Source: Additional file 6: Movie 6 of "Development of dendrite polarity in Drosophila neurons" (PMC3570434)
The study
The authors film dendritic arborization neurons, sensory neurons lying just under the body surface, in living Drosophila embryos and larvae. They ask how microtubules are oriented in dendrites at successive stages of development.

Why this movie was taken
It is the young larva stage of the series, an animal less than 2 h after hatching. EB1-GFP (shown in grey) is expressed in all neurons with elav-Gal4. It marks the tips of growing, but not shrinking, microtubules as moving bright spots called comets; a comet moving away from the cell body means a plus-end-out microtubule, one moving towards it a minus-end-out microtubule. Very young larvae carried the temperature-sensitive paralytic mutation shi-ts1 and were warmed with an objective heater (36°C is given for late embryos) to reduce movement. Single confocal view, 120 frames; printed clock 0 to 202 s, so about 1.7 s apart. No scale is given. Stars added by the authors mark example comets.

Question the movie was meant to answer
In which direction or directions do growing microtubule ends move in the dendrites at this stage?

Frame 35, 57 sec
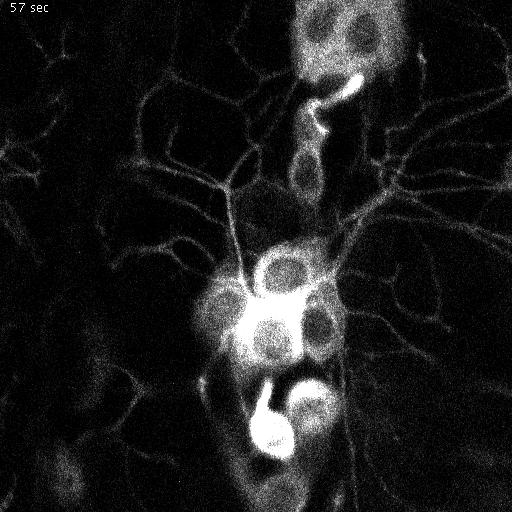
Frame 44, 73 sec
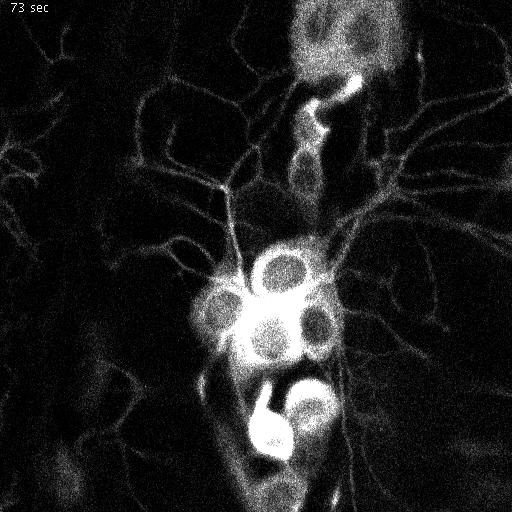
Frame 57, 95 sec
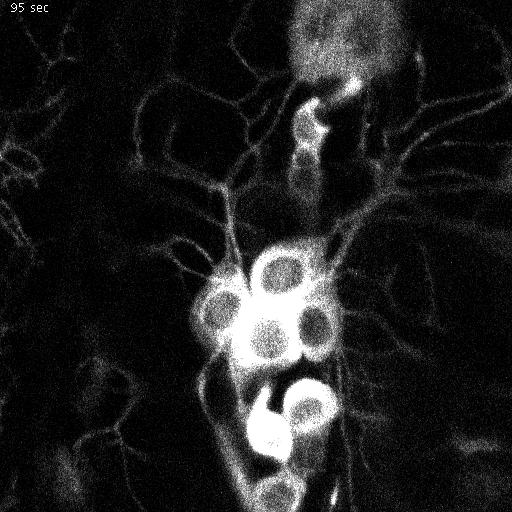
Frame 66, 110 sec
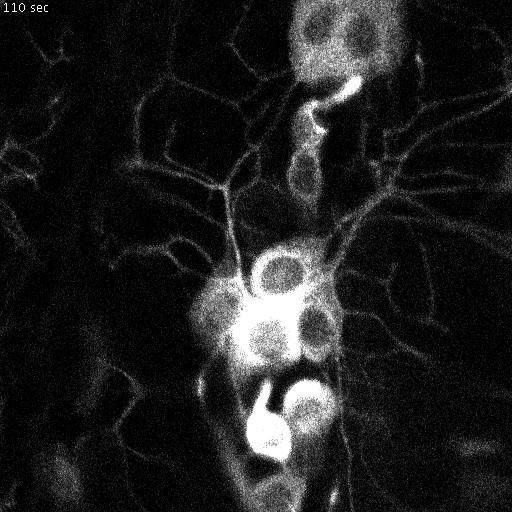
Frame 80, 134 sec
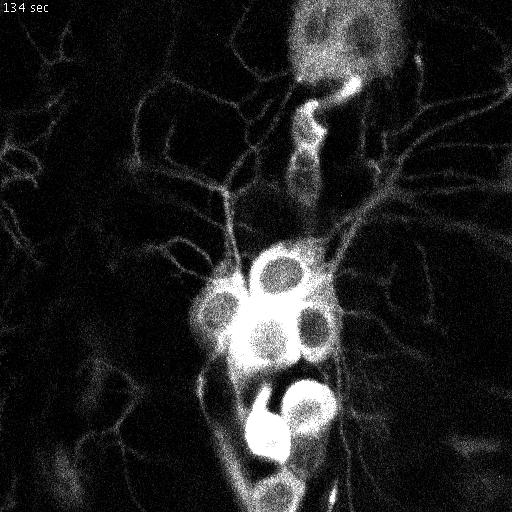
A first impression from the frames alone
Outward growth at the trunk base, with inward comets in the fan beyond. Seen (close tracking in the notes): a comet rises from the soma edge along the trunk base at about 53-80 s and is then lost among overlapping strands, while roughly 25 clear tracks in five fan dendrites all run inward. Known: plus ends growing out from the soma would disturb a minus-end-out array, and kinesin-2 is reported to steer plus ends at fly dendrite branch points. Inference: outward plus ends may be stopped or turned at the trunk-to-branch transition, so polarity may be sorted by compartment even just after hatching. The simpler alternative is that the trunk is a bundle of dendrites from two neurons, as its separate strands at 159 s suggest.

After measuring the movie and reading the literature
One outward comet at a mostly inward dendrite
In one just-hatched fly larva a single clear growing microtubule tip moves outward along the base of a dendrite trunk while the branches beyond show almost only inward-moving tips, but the trunk is a bundle that also carries inward tips, so the movie does not show that direction is sorted at the fork.

Two tests that the sorting idea needs are missing. Which neuron owns which strand cannot be known, because every neuron is labelled. Whether the outward comet stops at the fork could be tested, and the test was uninformative: past the junction neither outward nor inward movement rises above threshold.

What is there is modest. In this one animal, one microtubule tip leaves the soma edge on the right strand of the trunk and moves outward at about 2 pixels per frame. For 12 consecutive frames (39-50, about 64-83 s) it is the brightest point on the strand, and it exceeds shuffled controls at several line positions. Background lines gave no outward detections, and drift is too small to imitate it. The first reader saw it correctly.

The fan is also nearly as described: 16 of 17 linked tracks in the five bright branches run inward, the exception being marginal, with one more weak outward track in a dim strand. Two of the branches would hide most outward comets.

The trunk, however, is not an outward compartment. Inward tracks enter both of its strands, and weak outward ones occur in the left strand too. The strands are separate near the soma and merge where the comet is lost. A trunk-fan difference appears only when track segments are counted and weak ones included; with linked tracks no comparison is significant. Other movies do not settle it: the two-day larva is wholly inward (0 of 41 outward), stage 5 is unreliable, stage 4 leans the reader's way in one dendrite and not in another, and the second trunk of this movie shows no outward comet at its base.

The source paper already reports about 70% minus-end-out microtubules in new larvae, with both directions in single dendrites. Its Methods sort dendrites into those leaving the soma and those branching from another, but I found no result by category. The nearest later paper measured such entries in class I neurons: 13 of 47 approaching comets entered a dendrite, and kinesin-2 restrains them.

I conclude, at about 0.75, that this is ordinary mixed polarity seen in a bundled trunk. Sorting at the fork, at about 0.1, is untested; its cause even more so. Nothing here extends beyond one trunk in one larva.

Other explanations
(a) Plus ends stopped or turned at the trunk-to-branch transition. For: the comet disappears near the junction; the fan is 16 of 17 inward; a kinesin-2 stalling model exists for dendrite entry. Against: 1 comet, no turn seen; inward tracks share the strand; the continuation test is uninformative in both directions; the trunk-fan difference vanishes with linked tracks. About 0.10.
(b) The outward strand is a different neuron's dendrite, or an axon, not the fan's parent. For: elav-Gal4 labels all neurons; strands are separate. Against an axon: inward tracks enter the same strand, unless it is itself a bundle. The two-dendrite version is part of the best explanation; an axon about 0.10. Needs single-neuron labelling, which cannot be done here.
(c) Drift, focus or noise. Against: drift is far below 2 px/frame, focus jumps give horizontal lines, background lines gave 0 outward detections of 8. About 0.05.

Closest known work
PMC7394546 (opened), the nearest: EB1-GFP in class I da neurons; 13 of 47 soma comets that approach a dendrite enter, 88.9% of proximal comets inward, 63.6% outward after Kap3 RNAi; proposes stalling at dendrite entry. Same: a minority of outward comets entering a proximal dendrite from the soma. Differs: one neuron class labelled, entry site rather than the first fork, no newly hatched animals in the passages read.
PMC3570434 (source, opened): same movie and stage, mixed polarity pooled, no compartment split shown.
PMC5940173 (abstract only): kinesin-2 steering at branch points, linked by Apc and Apc2.
PMC13739272 (passages opened): Shot and a tip-based mechanism in class IV dendrites; does not report this.
PMC7375809 (abstract only): C. elegans dendritic growth cone makes minus-end-out shafts and plus-end-out tips.
Left as new: at most a trunk-versus-branch difference just after hatching, which is not established here.

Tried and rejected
Went against my first reading: the window-based r = 0.98 did not survive an unconstrained fit over frames 37-50 (r = 0.21), though 12 consecutive frames do follow the comet; 26 inward segments are only 16 linked tracks, and the trunk-fan difference is then not significant; the right strand first looked outward only, but shifted lines showed inward tracks. Hub detections (2 outward, 1 inward) were set aside as flicker of a fixed structure at the fork. The two outward tracks on an upper left branch of movie 6 were not counted, because the montage and mean image show crossing, doubled processes with uncertain soma direction; if real they would be outward comets in a branch, against the reader's idea.

